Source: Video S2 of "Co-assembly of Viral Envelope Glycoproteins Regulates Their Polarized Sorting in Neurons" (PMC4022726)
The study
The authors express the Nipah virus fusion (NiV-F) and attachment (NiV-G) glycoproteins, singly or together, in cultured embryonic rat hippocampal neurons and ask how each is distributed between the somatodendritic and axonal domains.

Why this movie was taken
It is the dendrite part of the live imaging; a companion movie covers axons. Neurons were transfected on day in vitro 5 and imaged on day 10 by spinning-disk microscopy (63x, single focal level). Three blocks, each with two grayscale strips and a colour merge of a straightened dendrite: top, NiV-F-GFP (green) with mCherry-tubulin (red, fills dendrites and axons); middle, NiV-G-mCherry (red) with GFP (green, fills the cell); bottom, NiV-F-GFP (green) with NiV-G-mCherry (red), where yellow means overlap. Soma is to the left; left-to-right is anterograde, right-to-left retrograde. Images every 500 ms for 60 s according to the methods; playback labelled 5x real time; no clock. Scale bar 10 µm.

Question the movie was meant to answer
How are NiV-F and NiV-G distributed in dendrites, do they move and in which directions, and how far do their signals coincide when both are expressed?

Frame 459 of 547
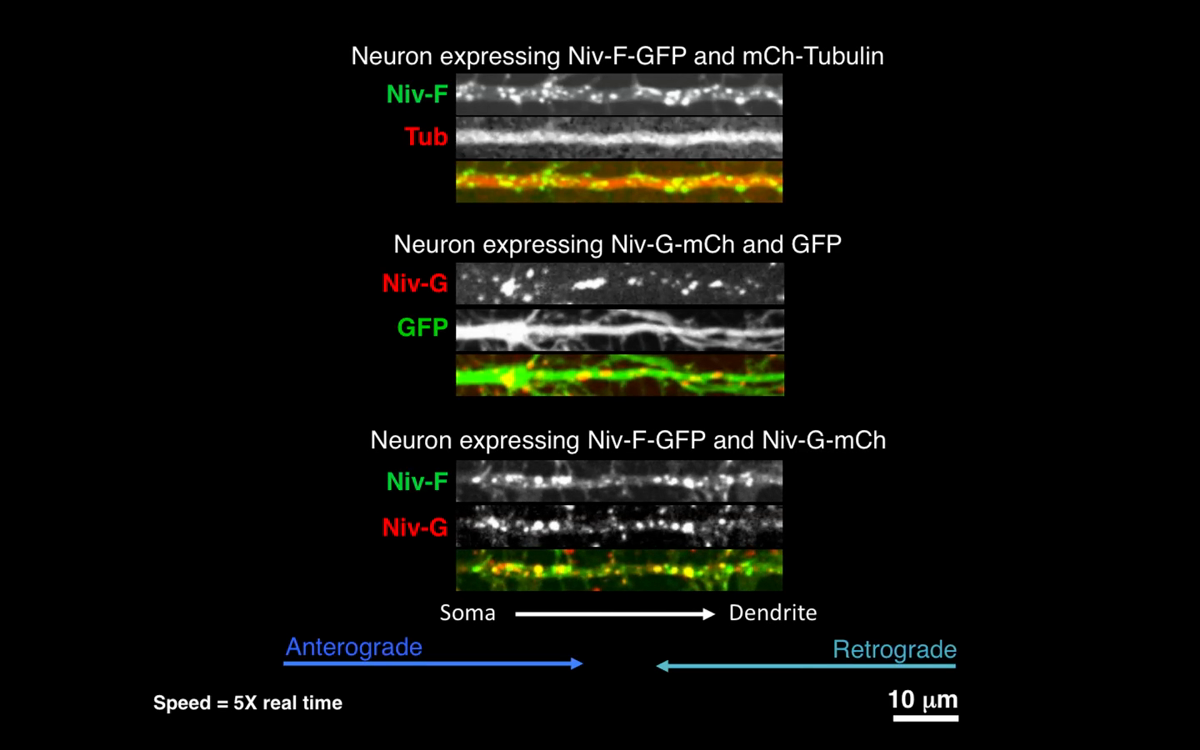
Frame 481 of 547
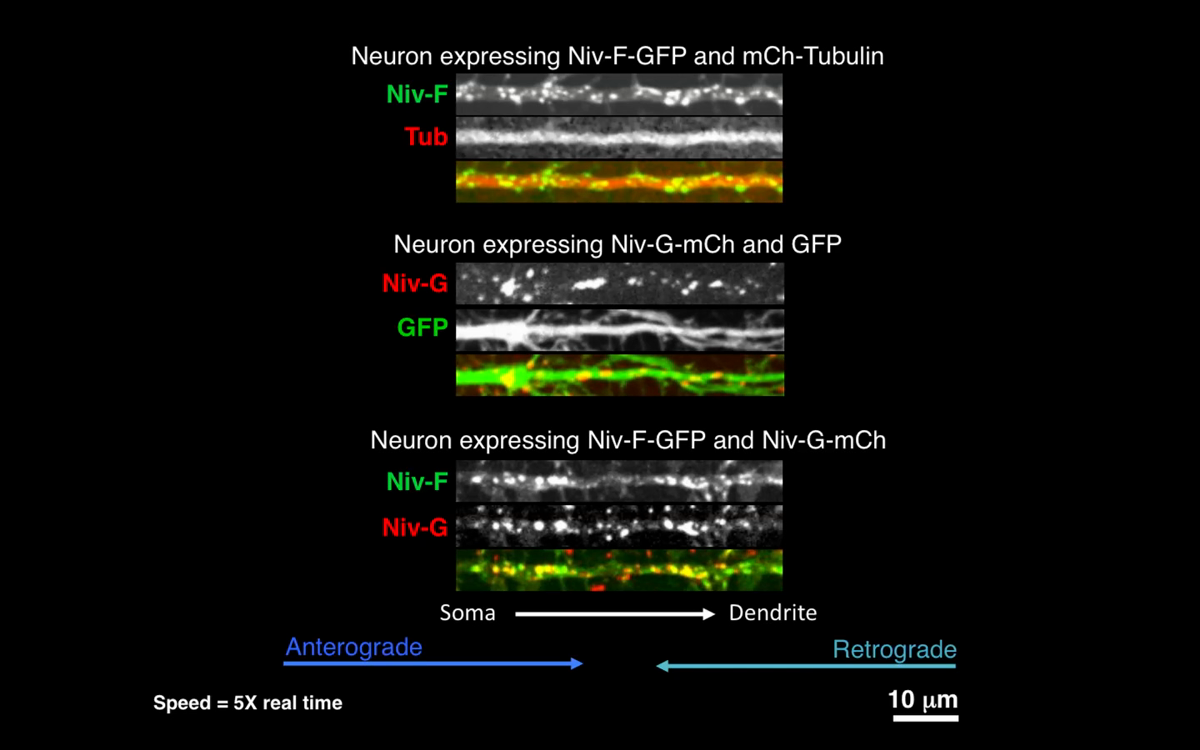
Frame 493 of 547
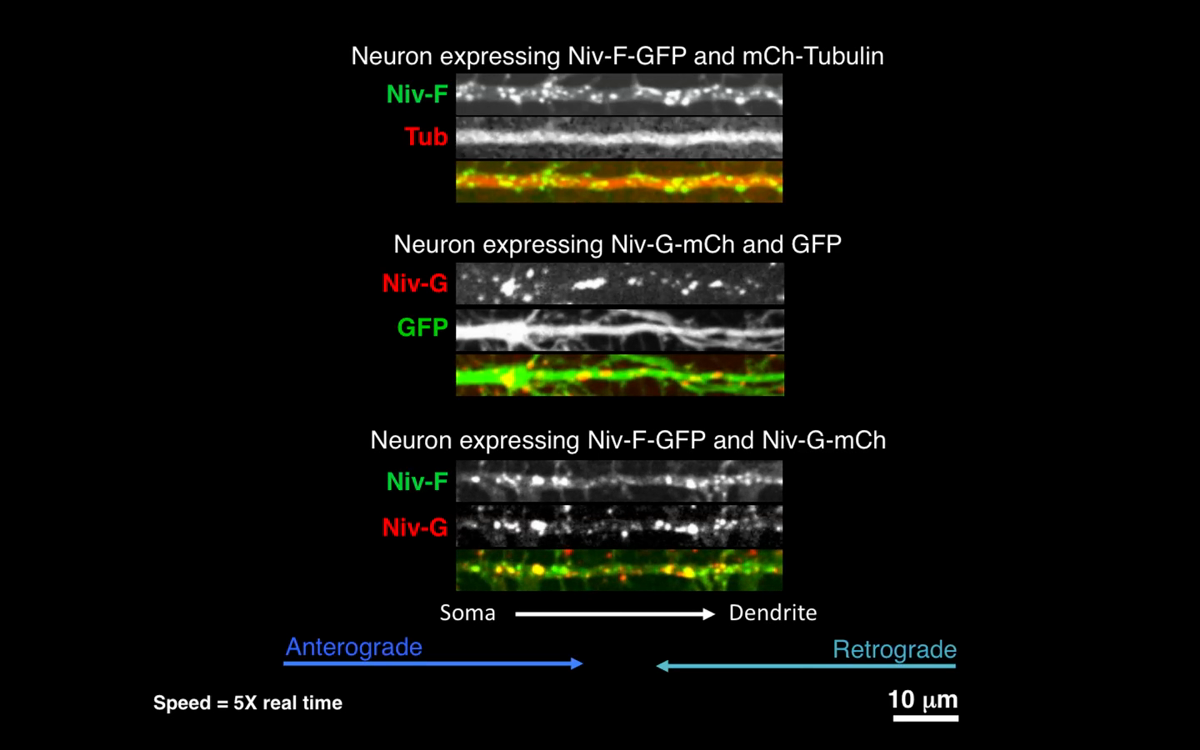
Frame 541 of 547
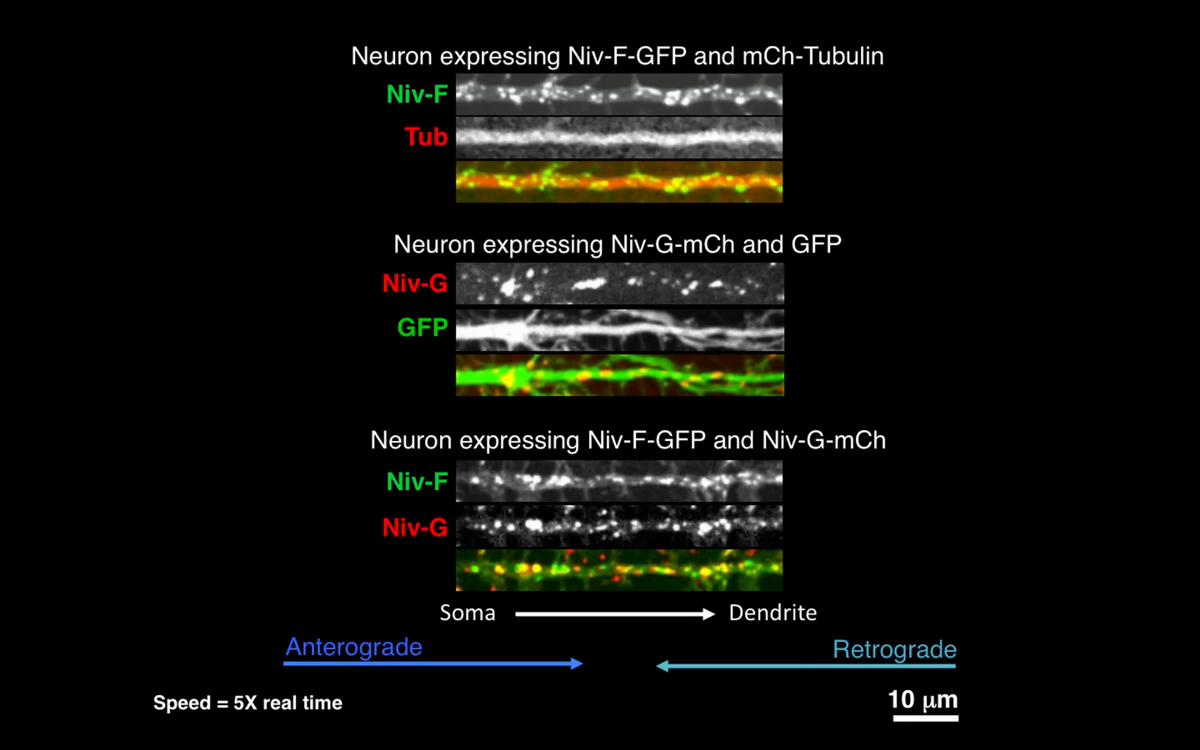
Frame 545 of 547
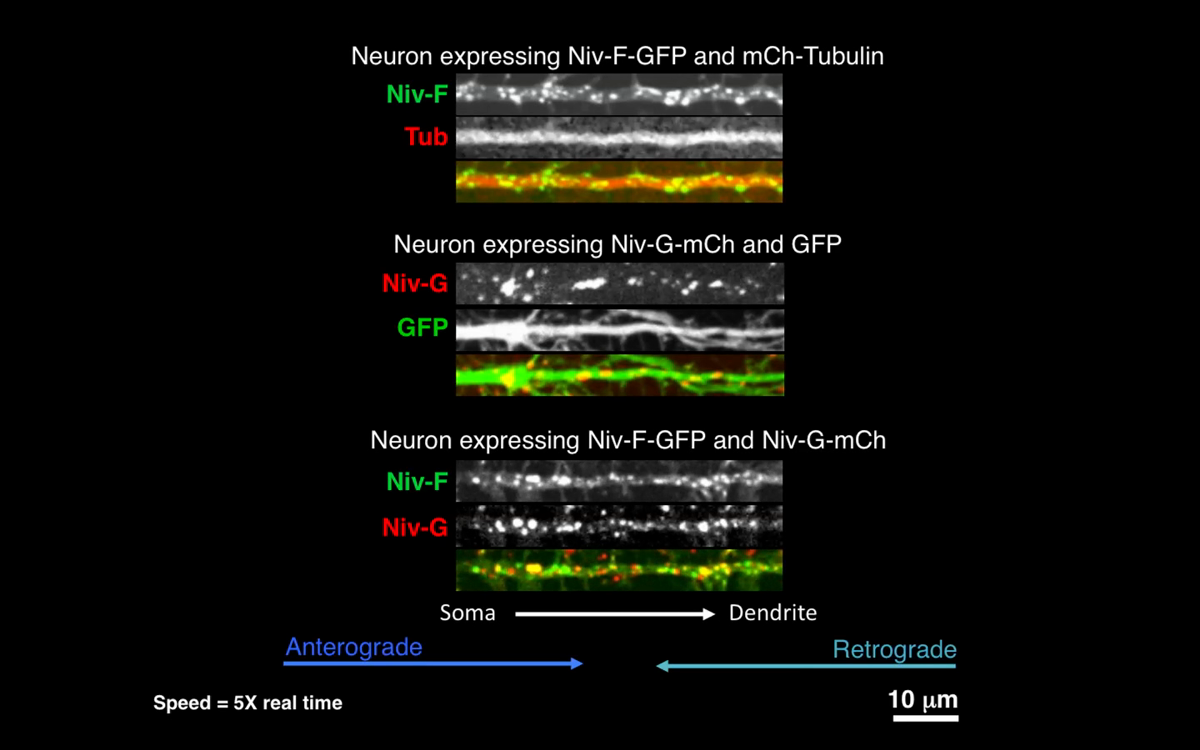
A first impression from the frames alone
One shared F+G carrier repeatedly touches, leaves and rejoins the same stationary shared compartment. Seen: after about 20 µm of stop-and-go inward travel, a double-labelled body closes on a stationary double-labelled body. The two then look like one body and separate several times, on either side, with excursions of about 2 to 3 µm. The partner barely moves, and each separated body has both F and G. Inference: this is more than random passing and could be a tethered pair, kiss-and-run content exchange between endosomes or lysosomes, or a tug-of-war around an anchored organelle. Known: transient endosome-lysosome contacts occur in other cells, and F is cut by cathepsins in endosomes, so repeated contact could matter for F maturation. Exchange itself is not shown, and crowding could hide a swap of identity.

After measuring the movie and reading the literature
Moving viral-protein vesicle keeps returning to a parked one
In one dendrite (1 pair of compartments) a moving body carrying both Nipah surface proteins meets a parked one three times and moves away in between, but whether the two are linked or merely pass each other cannot be decided from this movie, and no sharing of contents is shown.

What cannot be settled comes first. To call these returns more than chance needs a fair model of independent movement; to call them exchange needs unclipped intensities; to call them one pair needs the bodies to be told apart. The first gives conflicting answers, the other two cannot be done on this movie.

What is seen, in 1 pair in 1 dendrite, is real. A compartment containing F and G travels about 20 µm towards the soma, with pauses, and meets a parked compartment that also contains both. It touches at frames 466-472, slips just to the soma side, returns, goes about 3 µm to the distal side, touches again at 486-510, goes about 3 µm to the soma side until about 536, and touches a third time at 540-546. It appears in both strips and both merge channels. The F and G strips are offset by about 1 s, so only the merge should be used for coincidence.

Is it more than passing? Walks built from this carrier's own steps give three touches in 19-35% of runs, and fictitious targets along its path do as well as the real partner. But those steps already contain the reversals. Walks built from other carriers' steps give three touches in only 3-5%, and three touches with as much contact in 1-2%. Against that, the pair was noticed because it was striking, among about 16 mobile tracks and several parked bodies, so one such pair is not surprising (inference). The automatic search for more such pairs missed this one, so its near-zero count elsewhere means nothing.

One further fact favours coupling: the parked body, still until about frame 494, came to rest about 0.7 µm away during the longest contact, without drift. A push, a tether or a swap of identities in the unresolved overlap would each do this.

Exchange could be tested only on one neighbour. The G-bright carrier twice overlapped an F-rich, G-poor pair; G there rose by 35-55 grey levels on each visit and fell back to or below the start. No lasting transfer was seen; membrane contact is unproven.

The paper reports dendritic carriers of F and G and prints one frame of this dendrite, but no dendrite kymograph and, in the passages read, no repeated contacts; Figs 6, S4 and S5 are fixed cells or blots. Repeated endosome contacts are published, nearest in PMC9359993.

I still favour ordinary back-and-forth transport past a parked compartment, at about 65%, with coupling at about 22%. The mechanism is untested.

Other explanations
A. Tethered or coupled pair, or shared anchoring site (about 22%). For: three returns, rare (2.6-4.6%) against other carriers' motion; partner shift during touch 2. Against: own-step nulls and fictitious targets; excursions reach 3 µm and the partner does not follow; 1 pair, chosen after looking.
B. Kiss-and-run content exchange (about 5%). For: long unresolved overlap; known elsewhere. Against, in 1 neighbouring test only: the same G-bright carrier overlapped an F-rich, G-poor pair twice; red there went 87-88 before, 122 (visit 1), 82, 138 (visit 2), 70, then 63, so no lasting gain. Membrane contact there is unproven and a small transfer would be missed. For the named pair the test cannot be run: both bodies are clipped and nearly equal afterwards (red 23,300 vs 22,100; green 18,000 vs 16,500), and the earlier fits, which gave higher values (red 25,600-34,000; green about 37,000-39,600), absorb neighbours, so neither gain nor loss can be read.
C. Identity swap during the unresolved overlap at about 490-510: not excluded under any reading, roughly 25%. For: bodies alike, parked position moved 0.7 µm. Nothing positive shows it.
D. Image artefact (under 3%). The 1 s F/G offset and frame blending are real, but contacts appear in F, G and both merge channels.

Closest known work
Nearest: PMC9359993 (opened, passages read): Rab5 and Rab11 vesicles make kiss-and-run contacts with SNX1 sorting endosomes, often several endosomes for various times, with fluorescence gain or loss. Same: repeated transient contacts of mobile with larger compartments. Differs: C. elegans/HeLa, identified compartments, measured transfer, different partners rather than the same one. What is left as new: the sight of one F+G body returning to one F+G body in a dendrite, n = 1, unexplained.
PMC5026700 (opened, passages): endosome-lysosome kissing activates cathepsins in NRK cells. Differs: transfer shown; not neurons.
PMC8186482 (opened, passages): tethers and pores between late endocytic organelles in HeLa.
PMC5585371 (opened, passages): endocytosed Nsg1 in hippocampal dendrites is stationary or bidirectional with slight retrograde bias; repeat contacts not in the passages read.
PMC10035078 (opened, one passage plus abstract): dynein supports bidirectional late endosome motility in dendrites.

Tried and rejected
Two-spot fits with clipping: good when apart (482, 512-530), but in 490-506 and crowded frames the second spot jumps to neighbours; those points came from montages. Intensity exchange in the named pair: unusable. Drift as cause of the partner's shift: rejected. F and G strips as a synchronous pair: rejected, 1 s offset. Automatic counting of re-contacts: failed its positive control, because it did not find the known pair; its excursion-return detector gave 1 event in G-only, 0 in F-only, 0 in merge channels and 2 in the G strip. First version of this report called the contacts unremarkable from the own-step null alone; the independent-step null weakened that. First kymographs of the upper blocks used wrong rows, redone.

